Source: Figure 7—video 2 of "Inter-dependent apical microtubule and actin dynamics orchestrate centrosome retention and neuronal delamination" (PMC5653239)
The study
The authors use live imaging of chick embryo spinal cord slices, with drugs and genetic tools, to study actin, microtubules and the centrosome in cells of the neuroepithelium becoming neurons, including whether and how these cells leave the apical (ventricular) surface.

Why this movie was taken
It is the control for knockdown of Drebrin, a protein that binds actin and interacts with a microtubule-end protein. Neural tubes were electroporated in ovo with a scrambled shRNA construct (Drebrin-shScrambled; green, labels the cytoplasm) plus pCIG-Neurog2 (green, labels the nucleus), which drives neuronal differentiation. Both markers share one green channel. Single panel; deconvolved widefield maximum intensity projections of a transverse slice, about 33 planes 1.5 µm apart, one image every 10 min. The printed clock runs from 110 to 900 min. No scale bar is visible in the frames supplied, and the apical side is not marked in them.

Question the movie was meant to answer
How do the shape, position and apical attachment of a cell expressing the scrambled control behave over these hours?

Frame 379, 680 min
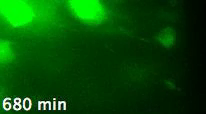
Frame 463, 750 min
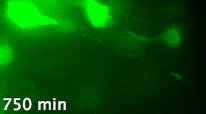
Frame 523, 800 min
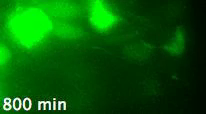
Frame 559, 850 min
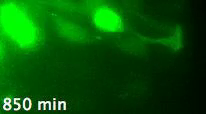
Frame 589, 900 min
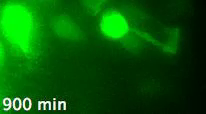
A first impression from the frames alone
The attached cell may be a still-cycling cell approaching division rather than a neuron failing to leave. Seen: from about 840 min the body becomes compact, and by 900 min it is almost round, closer to the margin, joined by one thick straight process to a spread foot. Earlier it moved to and fro several times. Established: progenitor nuclei move apically before mitosis, and mitotic neuroepithelial cells round up while keeping apical contact. Neurog2 does not make every electroporated cell leave the cycle at once. Inference: persistent attachment and late rounding could reflect cell-cycle state, which would make this cell a poor comparator for detachment. If it divided where it is, that would be division away from the surface. The movie ends before any division.

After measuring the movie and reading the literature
A rounded attached cell, possibly pre-mitotic, but unproven
One cell still anchored to the inner surface of the embryonic spinal cord becomes nearly round in the last two images of the movie, but the film ends there and carries no marker, so it cannot say whether the cell is about to divide or is a young neuron that has not yet let go.

Neural progenitors move their nuclei to the inner (apical) surface to divide, while newborn neurons move away and cut their apical process. The first reader proposed that one cell that never detached in this control movie was a progenitor about to divide. The tests that would decide this, a cell-cycle or postmitotic marker and frames after 900 min, cannot be run on this file.

The shape change is there, but briefer than stated. The file repeats one image per ten minutes. At 890 and 900 min the body is nearly circular at four of four thresholds (aspect ratio 1.07-1.23), but it was elongated at 850-880. Three earlier compact episodes, at 500-520, 720-730 and 820-840 min, all reversed without division. They are weaker evidence than that count suggests: they are round only at some thresholds, and one is clipped by the frame edge. Area at 890-900 is no new maximum. The centre came from 34 µm to 27 µm from the edge over the last hour, its closest. The process thickened, as it had been at 430-440 min, and the foot grew about 2.5-fold. The core is saturated, and the body's identity through 600-660 min is inferred.

What does mitosis look like in this assay? In the Stathmin movie one round cell by the margin scored 0.95 on the same disc test and by eye became two bodies by about 70 min. In Fig 5-video 4 a round body appears mid-tissue and, ten minutes later, one lies beside the margin. Rounding at 27 µm therefore does not rule mitosis out, and does not establish it.

The literature weakens the need for a cell-cycle explanation. Prospective chick spinal neurons stay attached for up to 20 h after division, and Neurog2 induces cycle exit after 24 h. Slices were cut 18 h after electroporation. In the paper's scrambled control 7 of 10 cells delaminated in 12-15 h, so an attached cell is expected. Against this, Neurog2 cells normally shrink their apical area while this foot enlarges, although a side-on projection does not measure that area.

The comparator argument misses its target. The figure from this movie marks another cell, the lower process that abscises; the attached cell is unmarked and the last still precedes its rounding. Whether it was counted is unknown. The authors themselves show dividing cells in electroporated slices.

Verdict: late rounding is real in one cell at two time points. "Approaching division" is possible (about 0.33) and untested; division away from the surface has no support. What remains new is a single unresolved example.

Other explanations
The first two and the last two are biological alternatives; the projection effect can act with any of them.
(1) G2/early M progenitor, the first reader's reading: about 0.33. For: round at 4 of 4 thresholds, size 10-13 µm, closest approach, thicker process, broad foot. Fig 5-video 4 shows by eye a round body mid-tissue at 150 min and one beside the margin at 160 min, so 27 µm does not exclude it; that these are one cell is inferred. Against: 3 of 3 earlier reversals, slow approach, no division on film, no marker.
(2) Projection or threshold effect: a spindle body seen more end-on in a saturated maximum projection; about 0.3 that it contributes. For: saturated core, AR threshold-dependent in earlier episodes, no new maximum of area. Against: 890-900 is round at all four thresholds.
(3) Dying cell: about 0.05. No fragmentation or blebbing seen by eye.
(4) Division away from the surface: about 0.02. 0 divisions of this cell seen.

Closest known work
Nearest: PMC5945229 (opened, passages): chick spinal cord; prospective neurons remain attached up to 20 h; Neurog2 drives cycle exit after 24 h and early apical-area reduction; progenitors in a transfected population go on to divide. Same question at population level. Left as new: only one untested single-cell example.
PMC5653239 (source, opened): same assay; shows mitotic rounding and division in electroporated slices; does not discuss this cell.
PMC10609122 (opened, passages): chick neural tube, basal-to-apical movement in G2, apical mitosis. Same biology; no Neurog2 attachment assay.
PMC5931692 (opened, passages): mouse cortex; M-phase cells round within 10 µm of the surface; here 27 µm.
PMC5356445 (opened, passages): zebrafish non-apical divisions; all those in spinal cord had lost apical contact; here the cell is attached.
PMC7252506 (opened, passages): chick slices, abscission and mitosis imaged; round cells after retraction with Arl13b knockdown.
PMC10570144 (abstract only): apical constriction synchronised with mitosis; here the projected foot enlarges.

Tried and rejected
Rounding as a pure display effect: rejected for 890-900 (round at 4 of 4 thresholds), kept as a partial factor for the earlier episodes.
Distance from the margin as proof against mitosis: rejected after Fig 5-video 4 showed a round body mid-tissue.
Nuclear/cytoplasmic redistribution as a test for mitosis: impossible, core saturated.
Disc-fit positive control: worked for 1 cell in the Stathmin movie (overlap 0.95, AR 1.06 at 0 min), which by eye becomes two bodies by about 70 min. In membrane-labelled Fig 5-video 4 it failed on 3 of 4 visibly round frames (overlap 0.74-0.77; 0.87 at 180 min), so that movie is used by eye only.
Merge and split of two bodies at 230-310 min as a division: rejected, two bodies are present before the overlap.
Corrected on re-check: my first draft gave too narrow an early area range and treated the earlier compact episodes as equal to the last one; they are weaker.

